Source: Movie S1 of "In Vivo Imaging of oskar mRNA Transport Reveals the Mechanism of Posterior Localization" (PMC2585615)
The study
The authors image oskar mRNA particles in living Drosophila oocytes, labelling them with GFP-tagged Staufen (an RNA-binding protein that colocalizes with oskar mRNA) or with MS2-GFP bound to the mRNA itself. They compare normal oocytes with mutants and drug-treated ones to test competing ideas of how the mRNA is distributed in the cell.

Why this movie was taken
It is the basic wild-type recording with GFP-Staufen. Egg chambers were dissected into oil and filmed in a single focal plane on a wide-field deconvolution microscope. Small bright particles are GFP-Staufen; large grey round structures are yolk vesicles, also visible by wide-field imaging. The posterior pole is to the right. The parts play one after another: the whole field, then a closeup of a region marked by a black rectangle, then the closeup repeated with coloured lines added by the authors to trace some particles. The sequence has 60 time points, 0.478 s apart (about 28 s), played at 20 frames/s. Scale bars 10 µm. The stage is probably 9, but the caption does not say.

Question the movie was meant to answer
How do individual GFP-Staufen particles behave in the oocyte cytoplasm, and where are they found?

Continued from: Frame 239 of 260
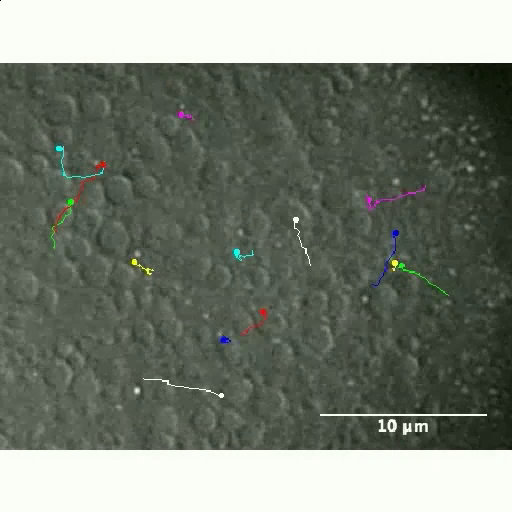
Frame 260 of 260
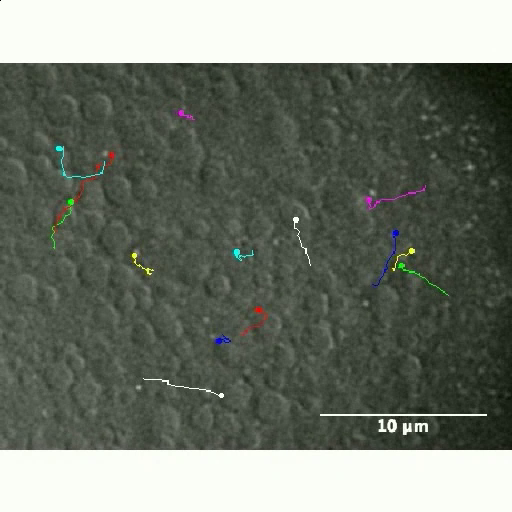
Two GFP-Staufen particles switch from pausing to directed movement, so a stall does not mean permanent tethering. The recently marked one near the pole waits, then turns and runs about 0.9 µm, mainly toward the posterior, in the second half of the interval. A particle within about a micrometre that had travelled away from the pole has a stationary marker, though its track may simply have ended. An anterior particle pauses, then advances about 0.8 µm obliquely posteriorly and stops again. Nearby yolk vesicles show no matching shift, so intermittent motor transport remains likelier than flow. I was too quick to favour jostling for the first particle.

Others drift 0.3-0.4 µm anteriorly or sideways, and many markers stay fixed. The posterior group persists, dimmer but without visible gain. Overall, short runs in varied directions, broken by long pauses, fit a biased random search better than one-way delivery, although these selected tracks cannot measure the bias or show particles being captured at the pole.

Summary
From other work, oskar RNA and Staufen travel as particles to the oocyte's posterior, where Oskar protein builds pole plasm; the route needs microtubules and kinesin-1. In this recording of about 28 s, localization is already well advanced. GFP-Staufen particles crowd near the posterior cortex, while others remain scattered among the yolk vesicles.

The whole-field part (frames 1-60, then a held image) shows mostly stalled particles, some moving in and out of focus, and a few clear runs: one anterior particle goes about 2 µm away from the pole near 0.7 µm/s (frames 20-26), and others in the posterior cytoplasm go about 1.5-2 µm away from it near 0.3 µm/s (frames 28-44, 50-60). The closeup (frames 81-140) and the tracked replay (frames 141-260, two frames per time point) show the same 28 s twice more. They add runs posteriorly, anteriorly and sideways, separated by pauses, some reaching about 1 µm/s. The longest traced run covers almost 5 µm toward the pole.

Nearby vesicles rarely shift more than 0.2 µm, so motors on variably oriented microtubules are likelier than flow. The posterior group persists without measurable gain, so its members are probably anchored or paused.

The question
The movie answers this partly. It clearly shows where particles are: clustered near the posterior cortex (frames 1 and 82) and dispersed singly through the cytoplasm. It also shows how they behave: many stay confined for seconds, while some make micrometre-scale runs in varied directions, pause, turn or restart (frames 20-26, 87-104, 109-125, 128-140, 176, 194, 228, 260). Opposed runs beside nearly stationary vesicles argue against bulk flow and one-way transport, and fit a biased random search. Other work measured this search in wild-type oocytes: about 12% of oskar particles mobile, 65% of tracks directed to the posterior, mean speed 0.36 µm/s (PMC5643094).

This movie does not itself measure the mobile fraction or the posterior bias, because the authors chose the tracks and some follow particles too faint to see here. It also does not show capture at the pole or identify a motor. All three parts replay one oocyte in one focal plane.

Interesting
1. Two anterior particles follow nearly the same path, within about 0.3 µm, roughly 6 s apart (frames 194 and 260). They may share a microtubule or bundle. My confidence is moderate for the overlap and low for the cause, since local drift could contribute. Filming particles with a microtubule marker would test it.

2. At least three runs within several micrometres of the posterior group lead away from it (frames 87-104, 109-125, 128-140), and they can be followed without the authors' lines. Either some microtubule plus ends point away from the pole there, as in the roughly 60:40 orientation bias reported (PMC5643094), or dynein, which associates with oskar particles (PMC3823658), carries them. I am sure of the direction, but not of the cause or how common it is. Unbiased tracking, EB1 comets for microtubule polarity, and acute inhibition of each motor would separate these.

3. The brightest anterior particle stays within about 0.8 µm throughout (frames 1-60), and a bright particle stays put beside the longest traced run (frames 198-236). Larger assemblies may be tethered or harder to move. My confidence is low, because focus affects brightness. Calibrated intensity could be compared with mobility in three dimensions, before and after actin or microtubule disruption.

